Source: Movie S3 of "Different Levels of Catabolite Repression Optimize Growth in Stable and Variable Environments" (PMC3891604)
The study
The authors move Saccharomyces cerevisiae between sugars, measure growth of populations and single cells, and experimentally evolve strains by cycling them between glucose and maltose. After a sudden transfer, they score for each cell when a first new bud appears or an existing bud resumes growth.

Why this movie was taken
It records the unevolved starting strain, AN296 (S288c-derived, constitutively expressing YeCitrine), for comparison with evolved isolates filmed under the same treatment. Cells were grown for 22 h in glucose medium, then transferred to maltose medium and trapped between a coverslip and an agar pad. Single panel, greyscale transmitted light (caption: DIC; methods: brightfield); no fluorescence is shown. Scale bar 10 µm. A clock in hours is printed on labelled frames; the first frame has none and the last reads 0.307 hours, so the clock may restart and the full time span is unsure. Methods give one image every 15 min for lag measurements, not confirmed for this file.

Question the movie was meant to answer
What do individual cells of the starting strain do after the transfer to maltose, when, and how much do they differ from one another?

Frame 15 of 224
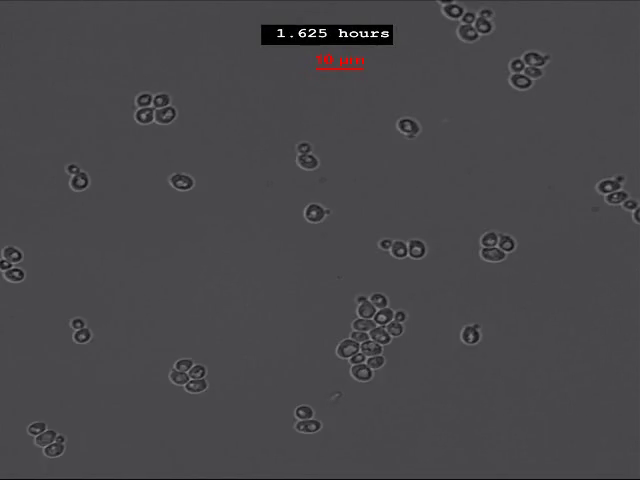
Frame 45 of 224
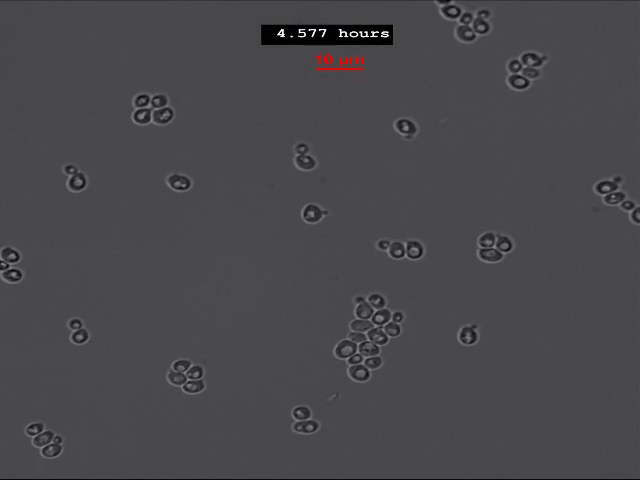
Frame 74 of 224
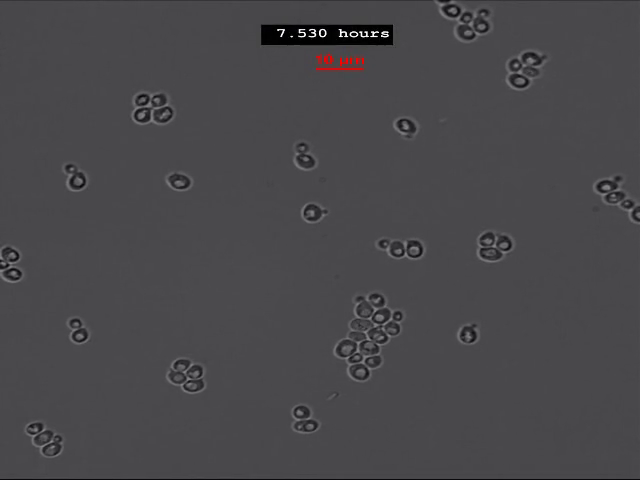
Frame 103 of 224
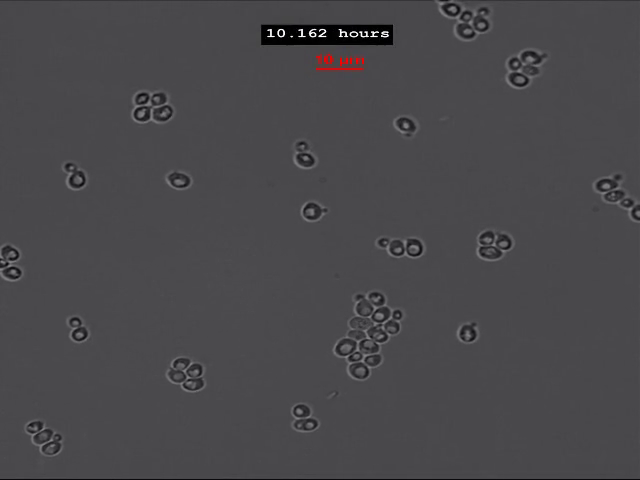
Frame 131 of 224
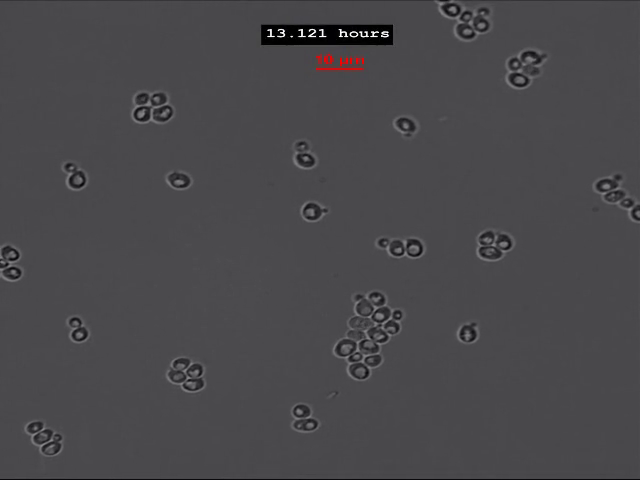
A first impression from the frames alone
Early fading of cell contrast marks the only cells that later enlarge. Seen: by about 4.6 h, three of roughly 40 cells have turned flat and faintly grainy while neighbours at the same focus become dark with a sharp vacuole-like body. All three began with visible internal structure. All three later enlarge: one probably becomes the restarter at about 15 h, its neighbour swells, and the third is about a quarter larger by 22 h. No persistently sharp cell clearly enlarges or buds. Inference: cells may commit to an outcome within the first few hours, more than 10 h before any bud, and a label-free drop in refractive contrast (less dense cytoplasm, or a changed vacuole) may reveal it. Other work shows that starvation condenses yeast cytoplasm, so the pale cells may be escaping or leaving that state. Three cells is a very small sample.

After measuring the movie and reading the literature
Dark sharp yeast cells mostly failed to restart
After yeast were moved from glucose to maltose, the one starting-strain cell that regrew had turned pale more than ten hours earlier, and in one evolved strain the cells that stayed dark and sharp were mostly those that never regrew, but in a second evolved strain paleness did not tell early from late cells.

Tests first. A general early predictor would need to hold in a second evolved strain, and it did not: in Movie S4, 12 cells measured at 1.33 h show no useful link between contrast and restart time (rho -0.38, p=0.22), and the earliest restarter is the most contrasted. No death dye, pH, vacuole or respiration reporter exists for these cells, so the cause is untested.

What is seen in Movie S3 is real. After transfer to maltose most arrested cells grow visually harder, with a dark rim and a bright vacuole-like body. Cell P1 does the opposite: its interior contrast falls from 15.3 to 8.7 grey levels by 4.6 h while the median of 45 others rises from 19.1 to 24.1. It buds at about 15.5 h and founds the only colony, 1 of 48 measured cells. P2 and P3 also become flat and grainy. P3 enlarges by about 14%; P2 hardly does; neither buds. Touching neighbours change in opposite directions, so focus is not responsible.

'The only cells that later enlarge' goes too far. w3 and c2 have equally low contrast values and w3 does not grow. Edge cell l3 flattens in a single step at 13.5 h and stays inert, more like death than recovery. P1 and P2 were already less dark at the start.

Movie S5, Isolate 3 under the same treatment, gives a larger test. In 16 objects (32 cells), contrast at 4.4 h separates 10 that bud from 6 that do not (AUC 0.97). The correlation with onset, 0.81, falls to 0.62 after cell area and number are removed, and among budders alone it is 0.48 and not significant. Larger groups bud sooner, which inflates it. Several initially dark cells flatten and bud late, so darkness at 4 h is reversible; M, N1 and Q flatten late without budding.

The reading I keep is narrow: in these two strains, lasting strong contrast goes with failure to restart, while paleness permits but does not guarantee it. The S5 link is present at 0.5 h, so it may be carried over from glucose growth, not decided in maltose.

The source text, Text S1 and Figs 1, 3, S1 and S3 report bud timing and survival, not appearance. The nearest paper opened, PMC8594939, describes an early split between respiring and non-respiring yeast using reporters. The unlabelled image association is what remains, as a new case of a known split. Blind scoring of many fields with a death dye would settle it.

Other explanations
1. Paleness is cell death or leak. For: l3 fades in one step and stays inert; the S3 caption says most cells do not survive; no death dye. Against: P1 and pale S5 cells divide. About 0.1 as general account, 0.6 for l3; P2 and P3 cannot be excluded as dying.
2. Size or thickness. For: several pale S5 cells are large. Against: S5 area does not significantly track onset (rho -0.33, p=0.21) and adjusting for it leaves 0.79. About 0.1.
3. Group size and shared lineage. For: first bud in an object comes sooner with more cells (rho -0.75), and pale cells cluster. Against: 0.62 remains after adjustment. About 0.3 for much of the S5 timing correlation.
4. Flattening is simply part of resuming growth, not an early predictor. For: F, I, K flatten before budding. Against: P1 is pale over 10 h before; but slow unseen growth could reconcile this. About 0.4.
5. Difference set before transfer. For: S5 rho 0.84 at 0.5 h; P1, P2 less dark at 0.64 h. About 0.5; compatible with the main reading, against commitment during maltose.
6. Focus or display artefact. Against: opposite trends in touching cells. About 0.03.

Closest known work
Nearest opened: PMC8594939 (Jacquel 2021, passages). Same: clonal yeast split early into respiring and non-respiring fates, followed by phase contrast and cytosolic pH. Differs: natural glucose exhaustion and fluorescent markers; the passages read do not use unlabelled contrast to predict regrowth.
PMC6211830 (Cerulus 2018, passages): same glucose-to-maltose single-cell lag; MAL induction is not the primary bottleneck. No appearance predictor in passages read.
PMC13622002 (search for brightfield, vacuole and similar words gave no match; abstract): respiring recoverers and fermenting arrestors.
PMC12642563 (abstract only): arresters and recoverers as bet-hedging.
Left as new: only the unlabelled transmitted-light association in this shift, in two movies. Four searches do not prove absence from print.

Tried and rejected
- 'Pale cells restart first' was my earlier wording; rejected after S4 and the within-budder test.
- Late watershed areas of P1 and P2 leak into the colony (1571, 479 px) and were dropped; masks for c7, c9, c11, r1, r2, k1, k2, R2 and t1 also failed or jumped at times.
- Group-minimum contrast is biased towards large groups; means used instead.
- A chance figure of 2.3e-4 assumed rank facts that ties with w3 and c2 break, and cells picked in advance; not used.
- S5 and S4 outcomes were scored by one unblinded observer in bins of about 1.5 h or wider; S4 used one cell per object, at 1.33 h only, and includes two cells of one cluster. S1 not scored: DIC shading.

